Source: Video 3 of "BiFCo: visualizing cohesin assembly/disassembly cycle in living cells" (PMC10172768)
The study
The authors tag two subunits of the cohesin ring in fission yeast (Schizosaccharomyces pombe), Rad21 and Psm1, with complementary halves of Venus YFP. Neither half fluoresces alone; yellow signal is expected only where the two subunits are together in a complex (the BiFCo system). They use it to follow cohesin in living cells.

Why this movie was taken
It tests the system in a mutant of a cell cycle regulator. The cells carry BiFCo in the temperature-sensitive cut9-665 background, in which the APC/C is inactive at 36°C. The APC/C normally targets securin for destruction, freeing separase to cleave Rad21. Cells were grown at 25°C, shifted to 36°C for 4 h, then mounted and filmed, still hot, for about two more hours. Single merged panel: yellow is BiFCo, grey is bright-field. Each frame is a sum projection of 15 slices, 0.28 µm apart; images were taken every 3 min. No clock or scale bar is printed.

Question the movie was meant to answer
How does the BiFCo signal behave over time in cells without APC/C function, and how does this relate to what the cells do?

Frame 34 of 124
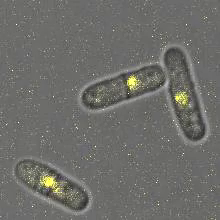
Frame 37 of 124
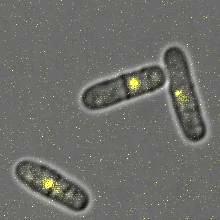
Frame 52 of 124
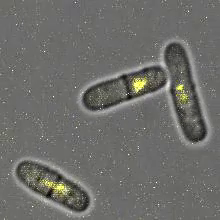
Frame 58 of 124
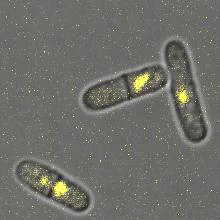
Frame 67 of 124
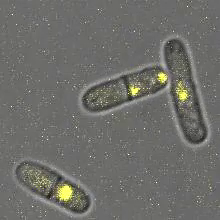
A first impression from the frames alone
Most of the chromatin mass crosses the division plane while the septum is closing, ending opposite to where it started. Seen: when the cortical marks appear, the bright part of the BiFCo mass lies on one side of the plane and only a faint tail reaches across (frames 32-43). Over about 10-15 minutes the brightness passes through the gap (46-53), and the small remnant is left on the side that originally held most of it (58). Inference: a constricting ring that simply squeezed the nucleus would be expected to leave most of it on the side where it already was. A reversal suggests directed force, such as actin-driven displacement, a spindle, or pressure differences between compartments. The notes record the shift but do not explain its direction.

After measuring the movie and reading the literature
One blocked nucleus crosses a closing division wall
In 1 of 3 filmed yeast cells that could not separate their chromosomes, nearly all the visible cohesin signal moved through the still-open middle of the growing wall and ended in the half opposite to where most of it began.

The tests that would settle this are missing: the isolated cell has no DNA, ring, actin, tubulin or envelope marker here, and only one cell shows the event. What can be checked is where the cohesin signal lies, and there the first reader is right for 1 of 3 cells.

Fission yeast cells without APC/C function cannot separate their chromosomes yet build a septum. In the isolated cell, a bright-field septum line is continuous from about frame 24 to the finished wall, so the early marks are at the eventual plane. Against that line the share of signal on the final side is 0.00 at frame 24, 0.31-0.34 at 36, 0.18-0.22 at 45, 0.50-0.52 at 51, 0.61-0.65 at 57 and 0.98 at 78. Fitted and independently read planes agree, and pixel noise cannot produce the change; plane shifts and clipping do not undo it. Each image fills three frames, so frames 43-58 are about 15 minutes.

Several measurements complicate the reading. The share goes back between frames 36 and 45. Before frame 27 the peak moved away from the extrapolated plane. At frame 57 more than a third remains on the old side. The brightening at frame 58 is shared by all cells and is an acquisition effect. The left remnant is not the end state; it is gone by about frame 75, through the gap or by fading. Closure of the septum could not be timed.

The two other cells do not cross: one already had 0.72-0.81 of its signal on the final side, the other keeps its majority on one side, unfinished. The other movies have no comparable cells.

The source paper uses this experiment to show that the signal does not drop; its figure crops this cell out. Methods and review history add nothing on position.

Displacement of the blocked nucleus is known. Yukawa and colleagues report it in cut9-665, with actin dependence and acceleration by ring constriction; Slp1-depleted cells end the same way. Their account covers the reader's suggestion of actin, which this movie cannot test. They describe constriction pushing an off-centre nucleus further off; this one was off-centre to one side and ended on the other. That change of side, in one cell, is all that is left as possibly new, and their videos, which I could not view, may contain it. A histone and ring marker in many cut9 cells, scoring side at ring assembly against final side, would decide.

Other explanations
1. A cohesin-rich domain moves while most DNA was already on the final side. For: BiFCo is not a DNA stain, and a faint tail reaches across from f30. Against: histone and BiFCo look alike in the two neighbours in Fig 5A (by eye). Not tested in this cell. About 0.15.

2. Spindle or microtubule push. For: other mutants show it (background in PMC7814194). Against: actin, not microtubules, is reported for mitotic arrest including cut9-665. Untested here. About 0.1.

3. Passive squeezing or pressure difference as sole cause. It could drive the late stage (f48-78) once the signal straddles the ring, but squeezing alone predicts exit on the majority side (0.66-0.82 on the old side at f36-45). As sole cause about 0.07.

4. Focus, drift, saturation or display artefact. The brightness jump is real and shared, but the share changes before and after it, with an independently read plane and outside noise limits. About 0.03.

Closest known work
Nearest: PMC7814194 (opened), Escape from mitotic catastrophe by actin-dependent nuclear displacement in fission yeast. Same: cut9-665 at 36°C among the mutants, unseparated nucleus leaves the middle as the ring assembles, constriction pushes it further, septation leaves one empty half; latrunculin A suppresses it. Differs: live work mostly in cut7-22; no bulk passage to the opposite side in the parts read. Its figures and videos could not be viewed, so such a trace there is not excluded. What is left as new: only the change of side, in one cell.

PMC9340479 (passages opened): Slp1/Cdc20-depleted cells, undivided nucleus pushed to one side with an empty compartment. Same end state; no crossing in the passages read.

PMC2213707: search hit only, not opened.

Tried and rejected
Absolute intensity per side: all cells brighten together at f57-60. Per-frame segmentation: failed around f60-78, so a fixed axis was used. Septum closure time from darkness across the cell width: inconclusive, so 'while closing' rests on lateral septum marks and signal bridging them. Nuclear outline in bright-field: yellow noise leaks into the blue channel. First noise resampling printed 0.0; replaced in a check. Cell 3 before about f102: the plane reading jumps between -7.6 and +7.9 px, so those shares are not used. Figure pixels are not available to scripts, so histone against BiFCo in Fig 5A was compared only by eye.

